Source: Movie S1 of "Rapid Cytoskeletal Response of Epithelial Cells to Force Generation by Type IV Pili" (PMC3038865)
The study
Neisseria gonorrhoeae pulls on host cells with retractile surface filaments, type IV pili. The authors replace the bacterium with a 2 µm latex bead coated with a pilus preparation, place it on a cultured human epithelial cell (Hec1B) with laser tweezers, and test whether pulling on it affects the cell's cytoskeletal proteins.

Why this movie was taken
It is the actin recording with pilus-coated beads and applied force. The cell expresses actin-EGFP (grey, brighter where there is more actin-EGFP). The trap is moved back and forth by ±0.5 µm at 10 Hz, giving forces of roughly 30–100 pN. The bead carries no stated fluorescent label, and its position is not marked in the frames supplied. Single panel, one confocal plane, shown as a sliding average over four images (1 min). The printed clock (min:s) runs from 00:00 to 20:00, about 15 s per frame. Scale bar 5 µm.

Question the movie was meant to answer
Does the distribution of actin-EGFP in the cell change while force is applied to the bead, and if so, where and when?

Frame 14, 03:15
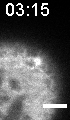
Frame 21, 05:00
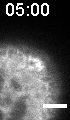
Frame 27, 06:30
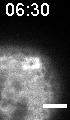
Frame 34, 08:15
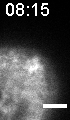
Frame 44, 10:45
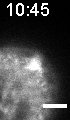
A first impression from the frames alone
The cell recruits actin to one site in two waves, first as a ring and then as a solid plaque. Frames: actin-EGFP forms a broken ring by 05:00 that is nearly closed by 06:30. It falls to a small one-sided patch by 08:15-09:00, rises again by 09:30, and is a filled plaque at 10:45-12:15. The plaque grows about 0.5-1 µm from the old ring's centre rather than exactly on it. Known: cortical actin turns over in seconds to minutes, and excitable actin networks with delayed inhibition can fire repeatedly. Inference: a persistent cue may re-trigger a refractory network, or the bead contact may be lost and renewed as the bead rolls or is re-engaged by pili. A focal shift probably deepens the dip. It does not easily explain the regrowth at 09:30, when the inner actin-poor regions are still blurred.

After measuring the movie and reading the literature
Apparent second actin wave follows whole-edge dimming
In one cell, actin under a pulled bead seems to fade and return between a ring and a solid patch, but stretches of cell edge away from the bead fade and return at the same time, so the pause is not good evidence for two waves, although the ring's centre does stay filled afterwards.

What is missing comes first: one plane was recorded, the bead was not tracked, and there is no membrane marker. Movement of focus and movement of the cell edge cannot be separated, and this is one bead with one dip.

The first reader saw actin gather twice, as a ring and then as a plaque. The shapes are there. A dark spot stays in place from 02:45 to 07:45 with a bright border nearly closed by 06:30, and a filled patch is there from 10:15. The fading between is modest: mean signal at the site falls 6-9%, lowest at 09:00, then climbs steeply.

The rest of the edge does much the same. All 11 rim bands measured away from the bead decline; 10 of 11 are lowest between 08:30 and 09:00. By 10:15 the site has risen 25% and the bands 4-28%. The upper margin draws back 1.2 µm from 03:45 to 09:00 and returns by 13:00. Divided by the neighbouring rim, the site shows a plateau and then a step, not a fall. A pulse confined to the bead would not do this. The first reader's refutation test, a dip that disappears on correction, is met in weak form: a true dip below about 20% could be missed, and one corrected measure still falls by up to 10%.

Some results cut the other way. Over six margin retreats the site fell in four and rose in two. From 09:00 to 09:30 the site rebounds more than 10 of 11 bands. Most important, the hole does not come back when the margin returns to its earlier position, and the ezrin movie behaves alike: the hole fills during a retreat and stays filled once the rim has recovered (2 of 2 movies). So the change from hollow to solid is probably not a simple effect of the section. True filling, engulfment or a lasting change in bead height would all fit. None can be tested here, and clipping of the brightest pixels may hide a shallow centre.

The paper already plots the dip in Fig. 2C without comment. Its mean of 20 actin beads has only a small, earlier shoulder, and the no-force mean also sags between 450 and 570 s. Voids where beads are enveloped are known from fibroblasts.

The two-wave claim is therefore not supported. What survives is narrower: in two beads, a hollow contact became a lasting solid patch, by a route these movies cannot settle.

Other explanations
(a) Excitable, refractory actin network firing twice (about 4%): for, raw dip and steep regrowth; against, 11 of 11 rim bands dim too, no dip in ezrin; no inhibitor or repeat test possible. (b) Bead contact lost and renewed, or bead rolling (about 6% for the dip): for, 0.7 µm shift and lasting change of shape; against, shift near the trap step of ±0.5 µm, paper reports irreversible attachment, distant rim changes too; no bead track. (c) Real edge retraction instead of focus: not separable; included in the explanation, as it is equally not a site-specific wave. (d) Ring closing inward like a constricting cup: for, kymograph walls converge f20-36 and the hole does not return at matched margin; against, the loss coincides with margin retreat in 2 of 2 movies; remains open, about 35% as a contributor to ring-to-plaque. (e) Bleaching or display scaling: interior falls smoothly 176 to 131 with no event at f37; rejected for the dip.

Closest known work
Nearest: PMC3038865 (source, opened): same bead, same dip in Fig. 2C, no interpretation. Next: PMC7835802 (opened, passages): 2 µm latex beads enveloped by fibroblast actin or vimentin, seen as a void in section because signal above is weak; fixed time points, no applied force, no pili. PMC3556026 (opened, passages): trapped fibronectin beads, and a vinculin-GFP circle round beads in about 50% of cells; another protein and ligand. PMC13458072 (opened, passages): meningococcal cortical F-actin reorganisation following membrane deformation; no two-wave account in passages read. PMC2699028 (opened, passages): bead uptake kinetics in epithelial cells, no actin flashes in passages read. PMC12111861, PMC8585483 (abstracts only): actin waves and target constriction in phagocytes. Repeated actin assembly on epithelial phagosomes is a recalled lead not found by checks. Left as new: only that the hole stays filled after the margin recovers, in 2 beads; filling itself resembles ordinary cup or plaque formation.

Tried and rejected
Lateral drift: interior registration within 0.3 px f16-77; unreliable at f1-12 and f78-81. Repeated or spliced frames: none by frame differences. Pure sectioning for ring-to-plaque: weakened by the matched-margin test. Interior control discs do not all dip: f27-37 changes are -6, +11, 0, +2, -9%, so the change is of the edge and nearby texture, not a uniform dimming. One rim band (right, y74-78) did not share the minimum (f31). Flat-disc Ir showed little dip; the Methods' Gaussian version gives 1.42, 1.30, 1.60 at f28, f37, f47, matching Fig. 2C in timing but not height there at f47. The free-search hole index finds large values at f60-75 at (63, 28), which lie at the plaque's dark outer edge, not a central hole (inferred), and were not used.

